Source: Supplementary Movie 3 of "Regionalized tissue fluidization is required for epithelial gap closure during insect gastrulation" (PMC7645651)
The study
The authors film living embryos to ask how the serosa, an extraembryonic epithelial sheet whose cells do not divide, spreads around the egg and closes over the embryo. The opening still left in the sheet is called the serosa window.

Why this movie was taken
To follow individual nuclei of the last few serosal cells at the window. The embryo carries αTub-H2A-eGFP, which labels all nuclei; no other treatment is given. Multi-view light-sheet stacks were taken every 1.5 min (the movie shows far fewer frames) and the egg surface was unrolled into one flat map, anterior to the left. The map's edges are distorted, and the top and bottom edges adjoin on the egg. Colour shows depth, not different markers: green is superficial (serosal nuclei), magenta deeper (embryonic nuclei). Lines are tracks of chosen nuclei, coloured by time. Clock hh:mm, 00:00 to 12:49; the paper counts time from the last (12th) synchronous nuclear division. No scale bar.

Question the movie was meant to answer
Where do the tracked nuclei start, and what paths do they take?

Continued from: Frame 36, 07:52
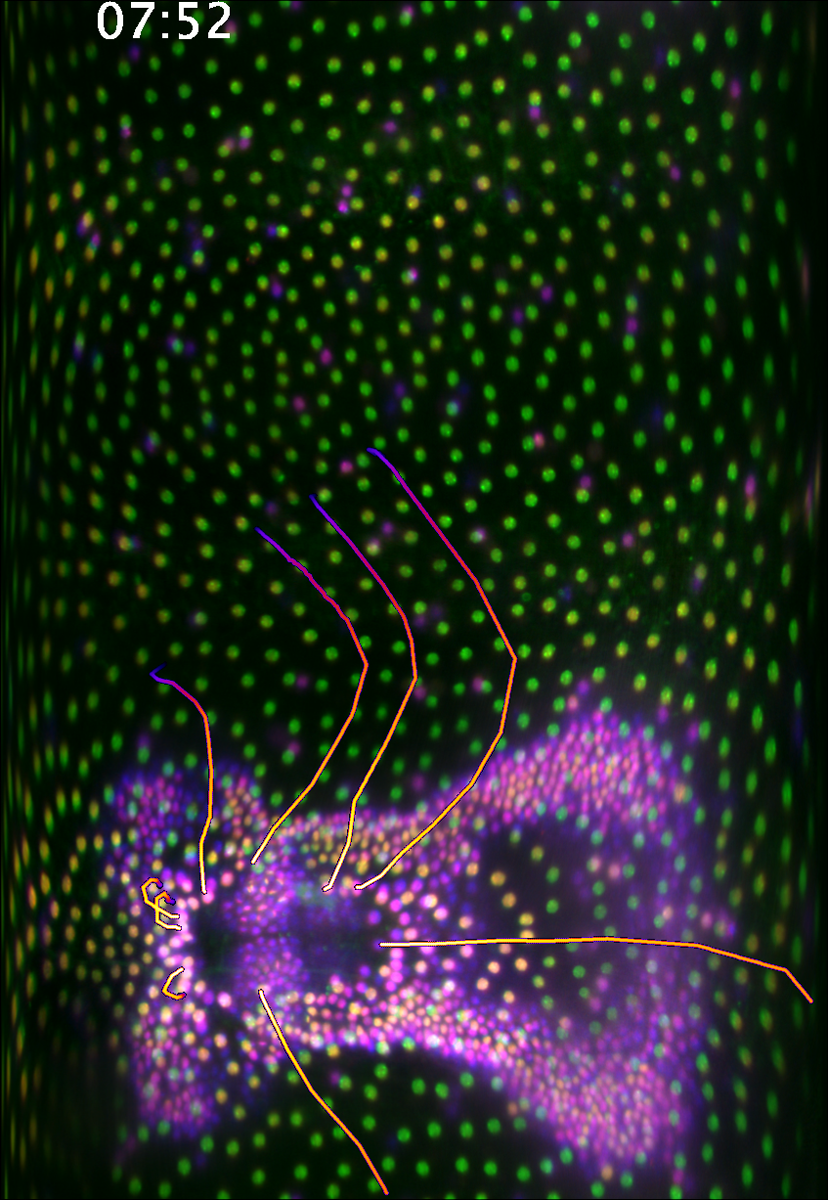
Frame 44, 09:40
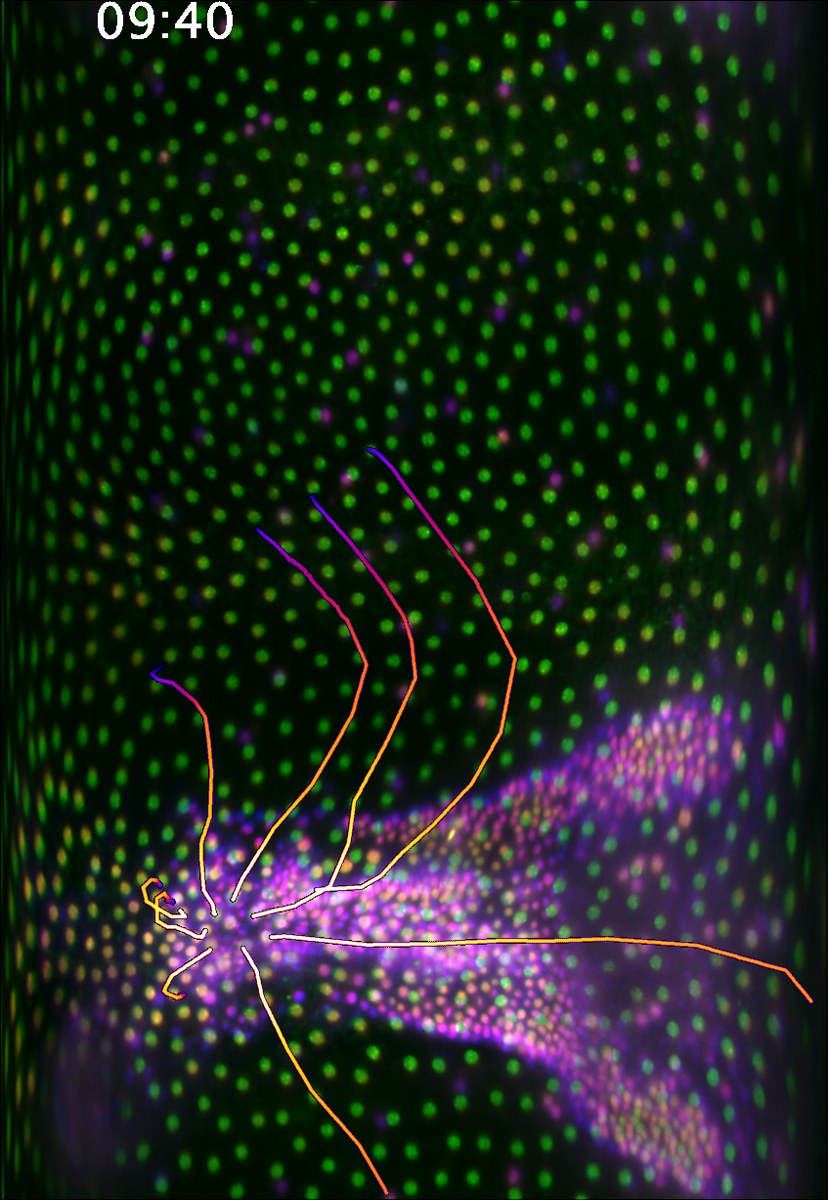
The serosa window is now almost closed: tracked nuclei from the posterior side, both flanks and the anterior edge converge into a small ring near the anterior-ventral end. The posterior nucleus still travels farthest, but its pace roughly halves after about 09:13. Two of the three anterior-ventral nuclei advance into the ring, so closure involves the whole circumference, though unequally.

The third anterior-ventral nucleus does not keep up. It lies just behind the rim at 08:19, stalls by about 08:46, then slips back anteriorly by about one nuclear diameter while others close in. This is the clearest sign here that a cell drops behind the rim as its perimeter shrinks, letting neighbours exchange. Of the two close flank nuclei, the foremost keeps advancing while the other's track ends at 08:33. Because that tip then stays exactly fixed, tracking probably ended, and the cell's fate is unknown. A contractile actomyosin cable, known at this rim from other work (PMC11274815), probably helps, but a histone label cannot show it.

Embryonic tissue fills the dark gap inside the window by about 08:33, then broadens posteriorly along the midline beneath the serosa, probably through renewed apposition and early germband extension. The anterior head-lobe patches fade from the mapped depth, so they have sunk or moved.

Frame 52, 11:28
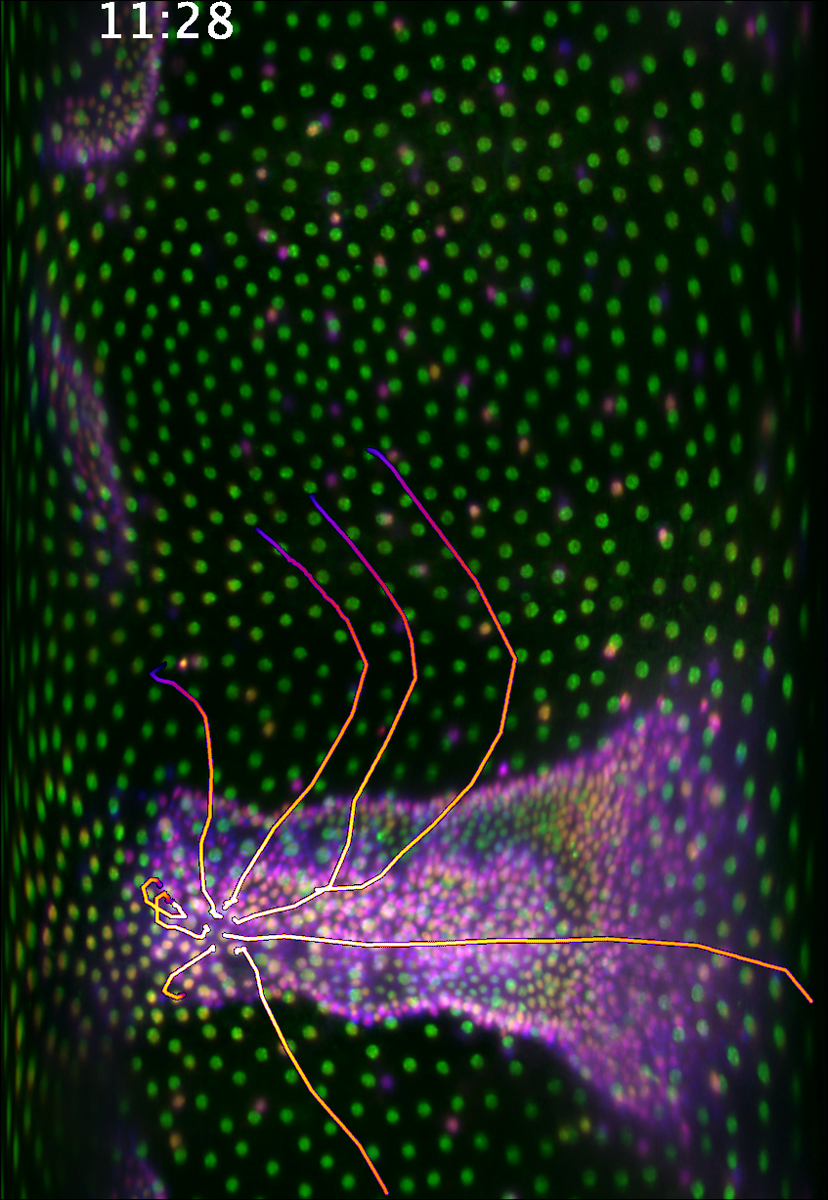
The serosa window closes its last gap, mainly along the egg's long axis. The flank nuclei on opposite sides stop approaching each other by about 10:07, but the posterior nucleus keeps advancing, more slowly, throughout the interval. Its distance from the facing anterior-ventral nucleus falls from about six nuclear diameters at 09:40 to about one at 11:28. The tracked tips now form a tight, rosette-like cluster, so closure is probably complete or nearly so, although unlabelled membranes could hide a pore.

The anterior-ventral nucleus left behind keeps sliding slightly away from the cluster, so it did not join the final rim. This again fits cells leaving the rim as it shrinks, with neighbours rearranging instead of all being squeezed together. The flank track that ended earlier gains nothing and tells us no more.

Beneath the sparse serosal nuclei, the embryo becomes a continuous, sharply edged band. Its crowded margins probably mark where it folds into its covering epithelium, called amnion but shown elsewhere to be largely embryonic ectoderm (PMC6047830). The posterior-lateral lobes blend into the band. From about 11:01 two dense patches also appear near the anterior pole, on either side of the probable dorsal midline; they may be head lobes curving around the pole. The abrupt change near 10:48 may partly reflect a shift in sampled depth, so it cannot measure germband extension.

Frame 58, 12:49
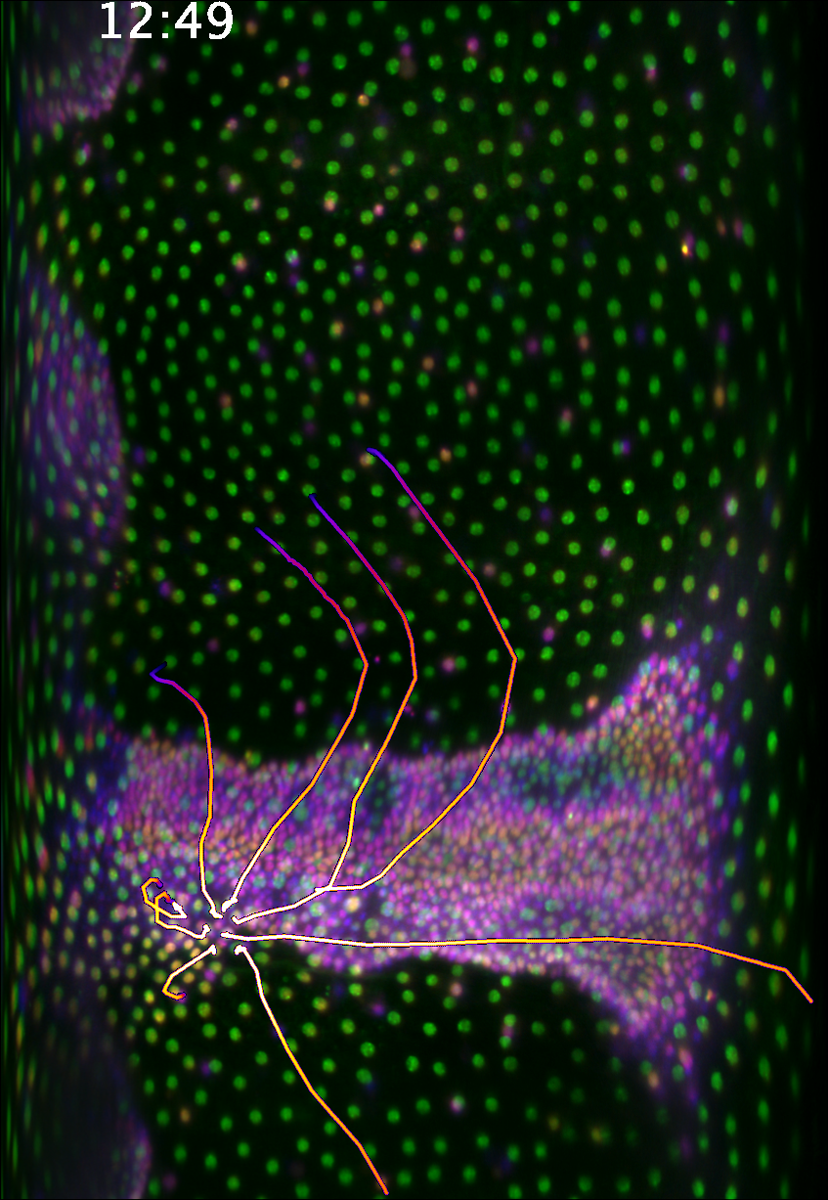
The embryo now turns about the egg's long axis beneath a stationary serosa, while germband morphogenesis continues. Both margins and the interior of the ventral band, and less clearly the anterior patches, drift the same way around the circumference, by roughly 15 degrees, mostly after 11:42. This is bulk rotation, not bending of one side. Serosal nuclei on the dorsal side, both flanks and the anterior-ventral patch stay in place meanwhile, so the embryo slips under the sheet rather than carrying it along. Rotation of the germband within the serosa is known from other embryos (PMC6047830), and fits two layers that have separated once the window closed. The tracked nuclei add only tiny shifts, as expected in a sheet that has stopped moving.

Inside the band, the dense midline domain loses its rounded posterior boundary by about 12:22 and becomes continuous with posterior tissue, probably through convergence and extension. The anterior patches stay separate, and one broadens markedly, supporting head lobes expanding or coming closer to the surface.

Across the movie, the tracked nuclei began scattered along the flanks, dorsal-posterior side and anterior-ventral edge, and took very unequal paths to one closure site. The anterior-ventral nucleus that stalled and backed away still suggests cells leaving the rim.

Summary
The serosa covers the egg without dividing: its cells space out while the dividing germ rudiment condenses, folds inward and leaves the surface. At 00:00 the blastoderm nuclei looked alike. By 01:48 another division wave had packed the germ rudiment, leaving the serosa with larger, sparser nuclei. From about 02:28 the dorsal serosa moved posteriorly and ventrally. Folding rounded the posterior pole between 04:16 and 04:57, and by 05:24 a horseshoe-shaped groove separated the rim from most of the ventral plate. The plate's midline sank by 06:04, probably as mesoderm internalised, and the last anterior connection disappeared between 06:18 and 06:45, completing the window's outline. By then dorsal nuclei, about four times sparser than at 01:48, had nearly stopped spacing out. The rim converged mainly from behind and from the flanks. Its width stopped shrinking by about 10:07, while the posterior side advanced until about 11:42, so closure was probably completed in the last part of that period. Beneath the serosa, the embryo became a continuous band and then turned about 15 degrees around the egg's axis while the serosal nuclei stayed in place. Contraction, pulling and rim cables were not measured, so the forces remain unknown.

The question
Partly answered. The tracked nuclei start scattered: three on one flank, one beside a head lobe, and three at the anterior-ventral edge. Nuclei from the opposite flank and posterior side join the map later (04:43–05:10), so their origins are not shown. Flank nuclei travel posteriorly and ventrally, then turn ventrally and anteriorly. The posterior nucleus runs almost straight anteriorly, while anterior-ventral nuclei stay nearly still until about 06:18, then loop toward the closure site. Most meet at one anterior-ventral site. One anterior-ventral nucleus stalls and backs away, suggesting that cells leave the rim; one flank track simply ends at 08:33. Without membranes or complete neighbour tracking the movie cannot prove exchange, but in the study's companion membrane recording, marked cells are followed leaving the closing edge.

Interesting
1. One anterior-ventral nucleus lies just behind the rim at 08:19, stalls by 08:46 and then slides back while its neighbours close in. The rim may shed cells locally, as a fluid-like tissue would. Confidence is moderate, since this is one nucleus. Test: label membranes, count rim cells, and score neighbour exchanges at the rim and dorsally.

2. Serosal thinning is staggered. Dorsal nuclei spread mainly before about 05:10, anterior-ventral ones only after about 05:37, and these stay closer together than dorsal ones even at 12:49. Anterior-ventral attachment to the vitelline membrane, known in *Tribolium* and thought to help make tissue flow one-directional (PMC13569860), may hold them back. The timing difference is fairly certain, although spacing near the map edge is distorted; its cause is a guess. Test: measure cell areas in three dimensions, make laser cuts, and knock down candidate integrins.

3. After closure the embryo turns beneath a still serosa, so the layers slip past each other. Confidence is high for this embryo, and other recordings show germband rotation within the serosa (PMC6047830). What drives the turning is unknown. Test: track serosal and embryonic nuclei together in several embryos, with and without disturbing yolk contractions.

